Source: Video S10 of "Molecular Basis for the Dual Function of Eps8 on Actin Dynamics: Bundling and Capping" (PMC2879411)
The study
Eps8 is an actin-binding protein that can cap filament barbed ends and bundle filaments. The authors map the parts of the protein involved and test point mutants in purified systems, cultured cells and worms.

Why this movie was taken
It belongs to a set comparing PIP2-rich endomembrane vesicles that rocket through the cell in the presence of wild-type Eps8, Eps8 mutants or GFP alone. Mouse embryo fibroblasts lacking eps8 were co-microinjected with Myc-tagged PI(4,5) kinase, lifeact-cherry and a GFP-fused Eps8 construct; here Eps8-Δbund (L757A, K759A), mutated in a motif chosen to disrupt bundling. Only lifeact-cherry (red, reports F-actin) is shown; vesicle membrane and GFP are not displayed. Single panel, spinning disk confocal, 100× objective. Frames every 3.3 to 7.1 s (exact interval for this movie not given), about 5 min in total; some frames in the file are repeats. No clock or scale bar is visible in the first and last frames.

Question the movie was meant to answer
How do the rocketing vesicles move in cells expressing this mutant, and how fast?

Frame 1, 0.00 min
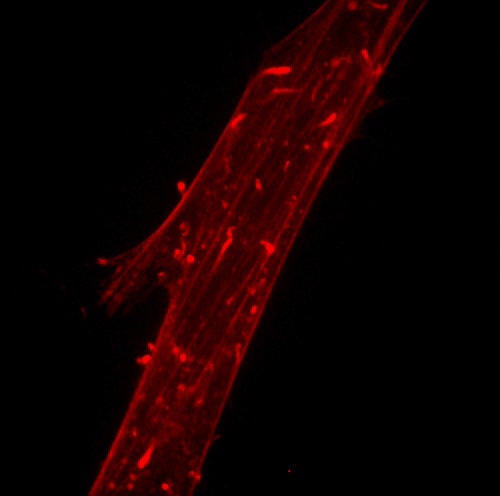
This elongated fibroblast has been turned into an actin-rocketing assay. It lacks its own Eps8, and the injected PI(4,5) kinase loads endomembrane vesicles with PIP2. In other work, such vesicles recruit N-WASP, which activates Arp2/3. New branches then grow barbed-end-first against the membrane, and the vesicle is pushed ahead of a comet tail that disassembles at its rear. Capping would normally confine growth to fresh filaments near the vesicle, while bundling could stiffen or cohere the tail. Eps8-Δbund, mutated to weaken bundling, tests whether that activity is needed for vesicle movement.

The cell has already assembled many F-actin structures that fit comets. Lifeact marks short, dense rods, some tapering to a faint end, as expected if older actin is thinning away from the vesicle. Others are hooked or wavy, suggesting curved paths. Several lie across the parallel stress fibres, so they are probably separate actin assemblies rather than pieces of those cables. The many round puncta could be vesicles with little tail, tails seen end-on or other actin patches, while knobs at the cell edge may be small protrusions.

The vesicles themselves are unlabelled, so a single frame cannot establish movement, direction or speed.

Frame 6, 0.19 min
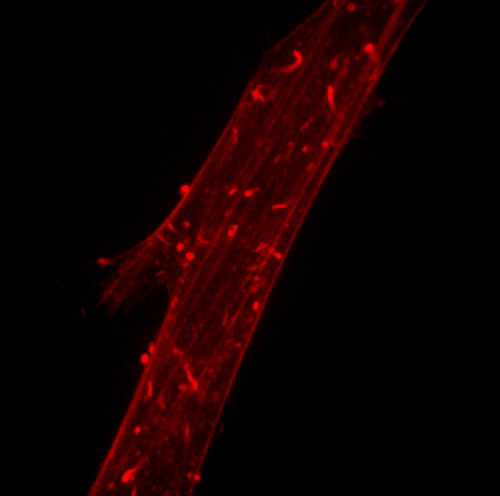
Actin assembly is now clearly driving movement: several comets advance by adding F-actin at one end while losing it at the other. The straight comet near the upper cell margin bends into a hook as its leading end turns, and its original rear fades. Its neighbour runs the opposite way and curls into a loop, while a third swings right through the direction of the cell axis, from about 30° on one side of it to about 35° on the other, as it advances. The tails keep the curve of the path just taken, so older actin probably stays anchored in the cytoplasm while new branches push the unseen vesicle. Uneven growth around the vesicle could steer these turns, and the third comet's course across the stress fibres shows that the cables do not dictate it.

Stress fibres and several puncta hold position, ruling out whole-cell drift. Vesicles can therefore rocket with Eps8-Δbund, and their tails remain compact, perhaps through capping, Arp2/3 branching or other crosslinkers. Whether they are slower needs the companion movies; the missing scale prevents an absolute speed here.

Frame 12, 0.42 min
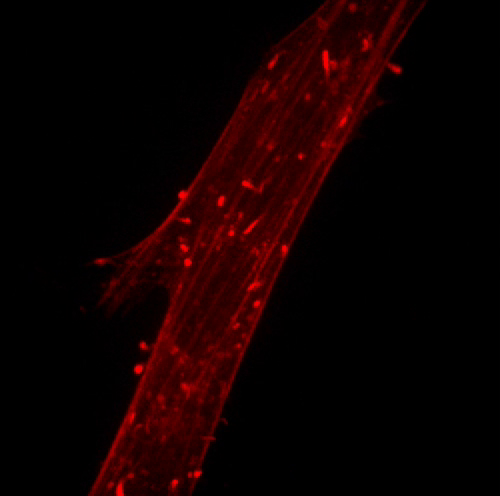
Actin growth keeps propelling comets through the Eps8-Δbund cell, and one now deforms its margin. Near the upper margin farther from the side branch, a comet crosses the cortical cables and ends up in a finger projecting beyond the cell edge, its dense F-actin outermost. Probably the vesicle ran into the plasma membrane and the growing network kept pushing; this strengthens the view that some edge knobs are protrusions.

Steering varies. The hooked comet completes its U-turn and heads down the branch-side margin, while a nearby comet runs almost straight, advancing by roughly its own length. In mid-cell, one dense comet turns almost in place, its tail swinging round while its head shifts little, as expected if new growth moves around the vesicle without a sustained push. A second, thinner comet runs down-cell towards its tail, and the two tails now meet in a sharp kink, so that kink marks an encounter and not one vesicle reversing.

The looped comet breaks into faint remnants, and the long oblique one lower down fades. Disassembly outpacing assembly would explain both, though a comet leaving the thin optical section would look similar.

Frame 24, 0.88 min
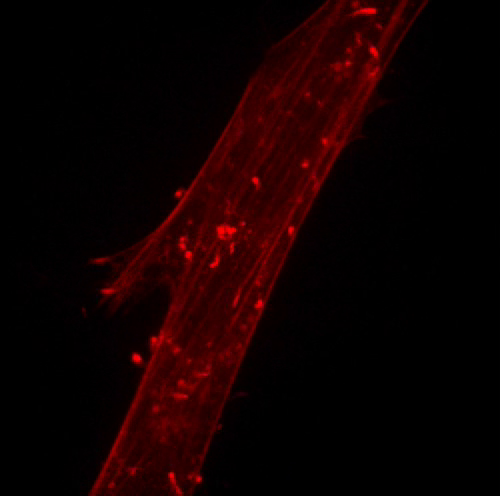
Actin comets keep rocketing, but obstacles and geometry redirect them. The finger pushed out near the upper margin collapses almost at once, leaving dense F-actin just inside the edge. Membrane tension probably outlasted the comet's push, or the vesicle turned back; either way, that deformation was brief. Another comet leaves the cell body, lengthens as it enters the side branch, then follows it outward until dense actin reaches the tip.

The mid-cell oblique comet turns and runs down the cell axis, becoming thin and faint alongside the stress fibres, which may guide it. The straight upper comet bows and swings to lie across the cell, again consistent with uneven growth at the vesicle.

In mid-cell, a punctum develops into a lobed, ring-like F-actin cluster, and short curved comets appear beside it and move away. Several vesicles may have gathered there, or actin may be assembling around a larger vesicle before breaking symmetry. Without a membrane marker these cannot be separated.

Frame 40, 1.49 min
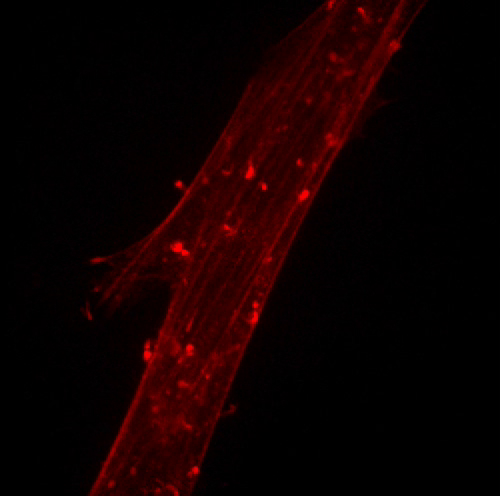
The Eps8-Δbund cell still makes motile comets, and the mid-cell actin cluster now behaves more like a gathering of vesicles than one large vesicle. It rounds up, then shrinks over about half a minute to a small curved remnant, while several comets in turn run down the cell axis beneath it, some stretched along the stress fibres. This fits vesicles leaving one after another and loss of the local network, though the link to the cluster is probable rather than traced.

Not all movement is alike. A dense spot on the margin opposite the side branch creeps steadily along the cortical cables, gaining F-actin without a long tail, perhaps because the cortex resists it.

Contact with the membrane also varies. An upper comet pokes out and is back inside almost at once, whereas a lower one crosses to the margin and leaves a hooked finger that persists. The knob below the side branch slowly draws back to the cell edge, as membrane tension would predict when pushing weakens.

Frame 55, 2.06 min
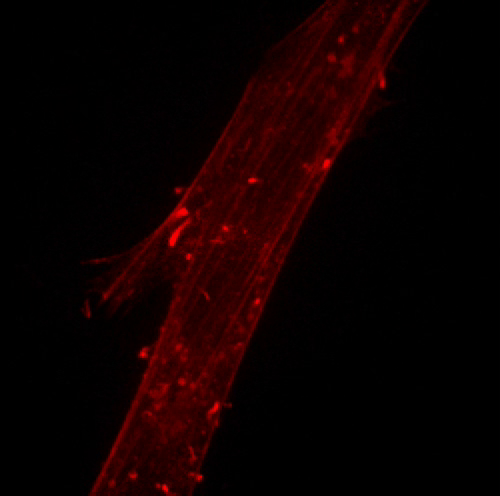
Actin assembly is propelling two comets near the side branch at unequal speeds and in opposite directions. A dense spot lengthens into a thick rod, reaches the upper margin, then bends along the cortical cables instead of breaking through, so cortex and membrane probably deflect it. A slimmer comet turns out of mid-cell toward the branch, its tapered tail curving behind; it travels roughly two to three times as far over the interval. Tail width probably reflects vesicle size or how much membrane nucleates actin, since a thread-thin comet also leaves the branch base for mid-cell.

The dense cortical spot still creeps along the opposite margin, showing that slow and fast movement coexist with Eps8-Δbund. Farther up, a comet raises a finger that then folds back along the cell edge, while a lower cortical comet runs upward and fades, by disassembly or by leaving focus.

The hooked finger proves only briefly stable: it shrinks to a stub, as expected when pushing wanes against membrane tension.

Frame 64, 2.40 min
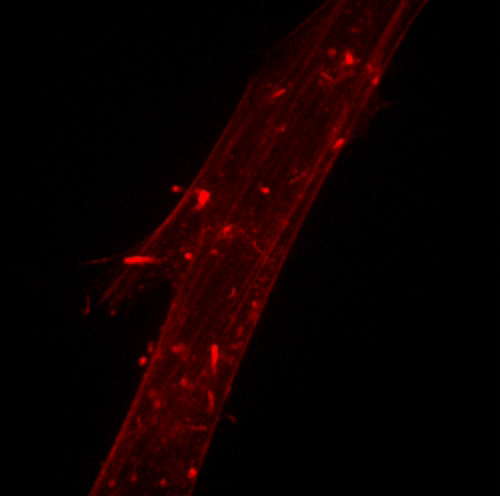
Actin growth is now steering one comet into the side branch. The slim comet first advances toward the branch base, then swings sharply outward and lengthens along the branch. Its F-actin briefly keeps the bend, with the older arm lying along the original course. That arm then fades and leaves a nearly straight rod, supporting tails that stay in place while the vesicle turns and that disassemble from the rear.

The thick comet by the upper margin comes off the cortical cables and hooks inward, so the cortex deflected it without trapping it. A thread-thin mid-cell comet also swings round by roughly a right angle or more. In contrast, a comet lower down leaves the opposite margin and runs nearly straight toward mid-cell, tapering behind, with a second comet below it. Straight and turning paths thus coexist, probably reflecting how evenly actin pushes on each vesicle.

The cortical spot keeps creeping along its margin. Farther up, the folded finger has been drawn back to the cell edge.

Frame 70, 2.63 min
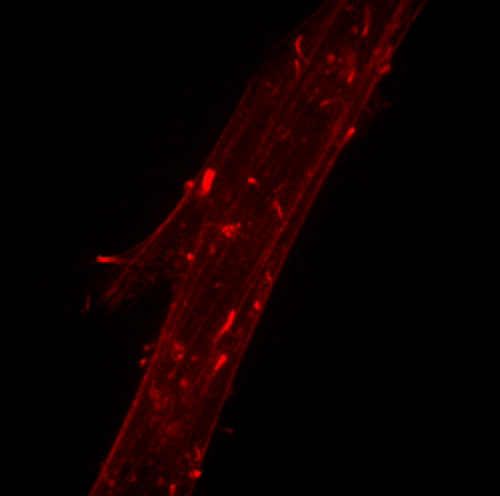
Actin growth is now driving two comets in tandem through the Eps8-Δbund cell. The thick lower comet and the one behind it run toward mid-cell, and both turn from oblique to nearly parallel with the stress fibres while keeping tapered tails. They cover similar distances, so each vesicle is probably self-propelled at a comparable rate, with the cables or a shared gap between them guiding the course.

The branch comet continues outward at a broadly similar pace and now projects beyond the branch edge, along the line of a faint process that already lay ahead of it. It may be moving inside that process rather than raising a new finger.

The thick upper-margin comet straightens and runs up alongside the cortex, covering roughly half that distance; a larger load or cortical drag could explain this. The cortical spot advances about as slowly. The knob beside the thick comet draws back to the edge, while the mid-cell cluster regains lobed F-actin, suggesting renewed nucleation there.

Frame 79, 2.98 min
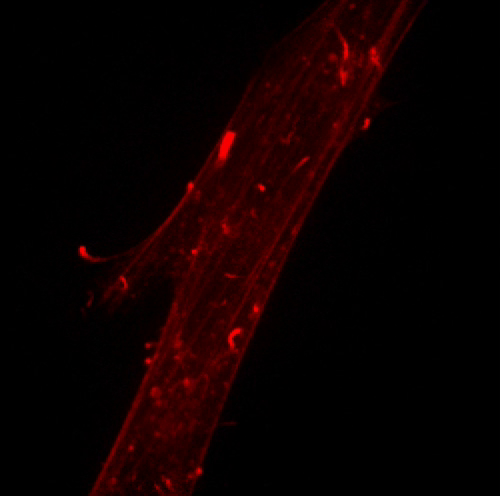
Actin assembly keeps the vesicles rocketing, but the two tandem comets part company. The leader thins along the stress fibres, then fades as its front reaches a thin comet that was already crossing inward from the opposite margin. That thin comet continues sideways as a faint rod, so the rod need not be the leader turning. The follower covers less ground, leaves the line of the cables and curls into a tight C. Shared cables therefore guided the pair only briefly, and uneven actin growth on the follower's vesicle probably sets its turn.

Near the upper end, a comet arcs across the cell and heads back down, a U-turn covering roughly twice the distance travelled by the thick margin comet. That thick comet nevertheless gains on its earlier pace and covers more ground than the branch comet, so tail thickness alone does not set speed.

The branch comet carries the thin process farther outward, then gains little ground as its tip hooks, as expected if membrane tension deflects or buckles it. On the opposite margin, the slow cortical spot itself leaves the cables and turns outward into a short projection, so long creeping along the cortex did not prevent it from pushing out. The mid-cell cluster shrinks again, so its renewed assembly was transient, while a small hooked F-actin structure brightens inside the branch.

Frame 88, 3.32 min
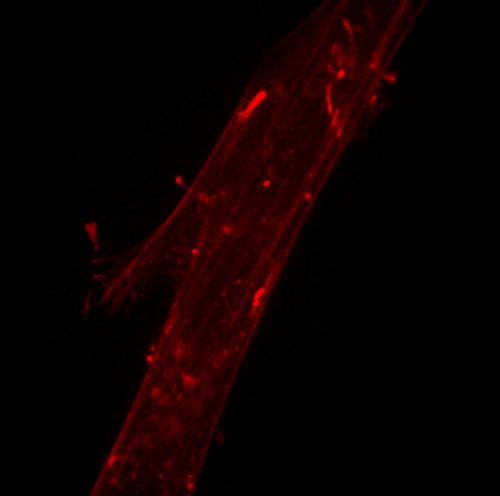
Actin growth is again pushing comets into the cell margin, and the outcome depends on whether cortex or membrane gives way. The C-shaped follower extends to the opposite margin, then turns up along the cortical cables, probably deflected by them; it now overlaps a compact F-actin punctum that has kept its place there. The slow cortical spot is far ahead up that margin, where its projection swings round and it runs on just outside the main cortical cables. The thick comet does the reverse of the follower, its front swinging off the cortex toward the cell interior as its tail narrows.

The branch comet's projection swings toward the cell's upper end and its tip briefly hooks back toward the cell, so the vesicle is probably still turning inside the finger. Its F-actin then flares into a dim wedge, perhaps as the tail disperses or leaves focus. Nearby, a knob above the branch is driven out as a finger, while pokes at the upper margin come and go.

Near the upper end, two comets descend in succession and the first meets a thin one climbing. Opposite headings this close argue against bulk flow and for separate propulsion of each vesicle with Eps8-Δbund.

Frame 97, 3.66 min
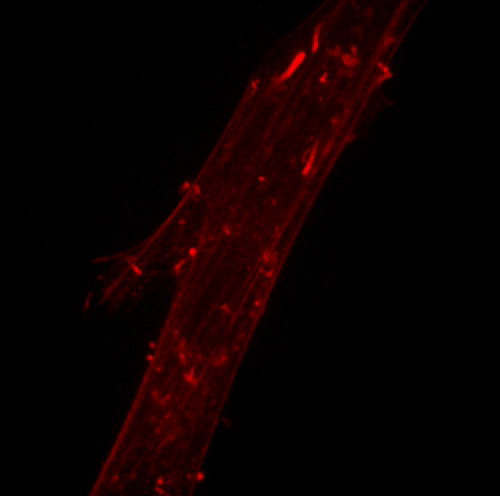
Actin growth now carries the thick comet away from the cortex: it runs up the cell roughly parallel to the stress fibres, keeping a dense front and tapering rear. Near the opposite margin, a slimmer comet covers a broadly similar distance downward; its cane-shaped tail straightens out, as expected if the vesicle completes a turn and older actin disassembles. A third comet arcs across the upper end and descends toward the thick one, again showing independent headings.

Membrane tension seems to win at the branch. The flared projection folds back onto the branch, and a compact F-actin rod crosses its edge and ends up inside, so the earlier wedge was probably not the end of that comet. The finger above the branch also draws back, late and quickly.

The former C-shaped comet continues up the margin cables, curls and breaks into faint remnants, through disassembly or loss of focus. The compact punctum it overlapped stays behind in its old place, so the two were separate actin assemblies and the passing comet did not carry it along.

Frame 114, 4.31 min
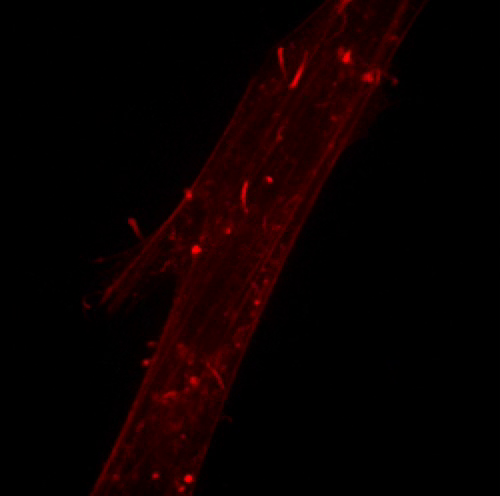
Uneven actin growth now turns two comets almost back on themselves. The slimmer comet near the opposite margin runs down, curves across mid-cell and heads up; a second comet briefly behind it fades. The comet descending past the thick one swings toward the upper margin and climbs, while another moves down beside it. Each tail stays bowed along the recent path, so the vesicles turn without a pause long enough to dissolve their tails. The thick comet keeps straight and leaves the field at the upper end, so turning is not inevitable.

At the branch, membrane tension's win was only temporary: dense F-actin turns upward, crosses the edge and drives out a new finger with a thin stalk. The retracted rod probably re-engaged, though a comet from the branch base could have replaced it.

The punctum at that base barely moves yet brightens, so actin assembly alone does not guarantee propulsion; it may be symmetric or anchored. Eps8-Δbund still permits sustained, steered rocketing.

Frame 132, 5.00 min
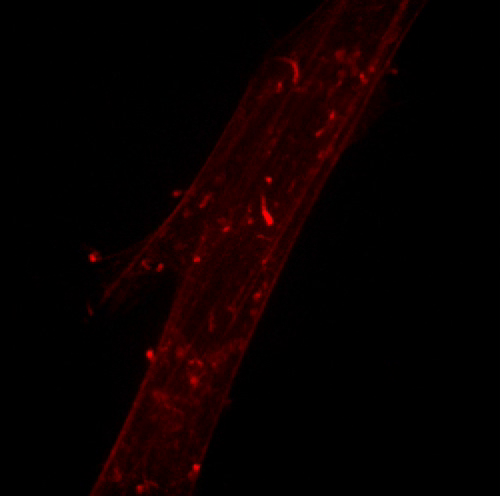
Actin growth is still propelling several vesicles independently at the end of the movie. The descending upper comet bends toward the margin, turns down-cell and passes within a tail's width of the climbing mid-cell comet. Neither stops, as expected if each vesicle is pushed by its own network. The descender covers several of its own lengths, passing an almost stationary F-actin punctum. The climber then arches across the cell, apparently beginning another U-turn.

Near the opposite margin, a dense F-actin patch becomes a short, thick comet. It moves down roughly half as far, then thins, perhaps through disassembly or loss of focus.

At the branch, the finger swings outward, lengthens, then compacts into a round knob on a thin stalk, probably as its tail disassembles while membrane holds the vesicle. The punctum at the branch base dims without launching, so its brightening was transient.

Eps8-Δbund thus permits persistent, often curved rocketing at varied speeds. Whether weakened bundling changes that speed requires calibration and the companion movies.

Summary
PIP2-loaded vesicles in this Eps8-null fibroblast probably recruit N-WASP and Arp2/3, as in other work, and are pushed by actin assembled at their surface. Lifeact shows the resulting comets, dense in front and often tapering behind, as older F-actin is lost. From 0.19 min they move in different directions while stress fibres hold position, so neither bulk flow nor cell drift carries them. Tails preserve recent paths through bends and U-turns (0.42, 2.98, 4.31 min), which suggests that older actin is anchored while uneven new growth steers the vesicle.

The cell margin limits this force. A finger rises at 0.42 min and has collapsed by 0.88 min; other comets turn along the cortex, and a spot that creeps along it turns outward by 2.98 min. From 2.40 to 3.66 min one comet enters the side branch, projects beyond it, then apparently folds back. A new finger appears by 4.31 min and compacts to a stalked knob by 5.00 min. Mid-cell actin clusters at 0.88 min, shrinks and briefly recovers. Comets still move at the end.

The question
The movie answers how they move clearly, but how fast only in relative terms. With Eps8-Δbund, vesicles rocket throughout on compact, tapered tails, in straight, hooked and U-turning paths (0.19, 0.42, 2.40–2.63, 3.66–5.00 min). Without the repeats, 89 different images span about 5 min, or roughly 3.4 s each, the short end of the stated range. On that clock, freely running comets cover a distance equal to the cell-body width in about 30–45 s. The thick comet needs roughly 40–60 s and gains pace as it goes, so tail thickness alone does not set speed. The cortical spot needs nearly 2 min.

Absolute speed cannot be given without a scale, and the vesicle membrane is not shown. In the companion movies, comets also move with GFP alone, so Eps8 is not required for propulsion in these cells, nor is the mutated motif. Rough tracking gives overlapping speeds with wild-type Eps8, Eps8-Δbund and GFP, but one cell each, at an unconfirmed common scale, cannot rank them.

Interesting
1. Sharp turns without stopping. Comets reverse course with bowed tails (2.98, 4.31 min). The wild-type Eps8 companion cell shows U-turns and near-complete loops too, so turning does not depend on weakened bundling; uneven nucleation is a better guess. The turns are certain, the cause is not. Compare path curvature across several cells while imaging vesicle membrane and N-WASP or Arp2/3.

2. Different outcomes at the margin. Comets raise short-lived fingers (0.42, 4.31 min) or deflect along the cortex (2.06, 3.32 min). Impact angle, cortical density and membrane tension may decide which. I am fairly confident of the outcomes. Label the plasma membrane and vesicles, then change tension osmotically or weaken the cortex.

3. Long-lived actin spots that barely travel. A punctum inside the margin opposite the branch keeps its place from 0.00 to 5.00 min, even as a comet passes it (3.32–3.66 min). One at the branch base about doubles its F-actin by 4.31 min, then falls back, after allowing for bleaching. F-actin also recurs at the cluster site. These may be anchored vesicles, symmetric actin shells or other patches. Position is clear; cause is uncertain. Membrane labelling and photobleaching of lifeact and actin would separate vesicles from patches and test whether their F-actin turns over.

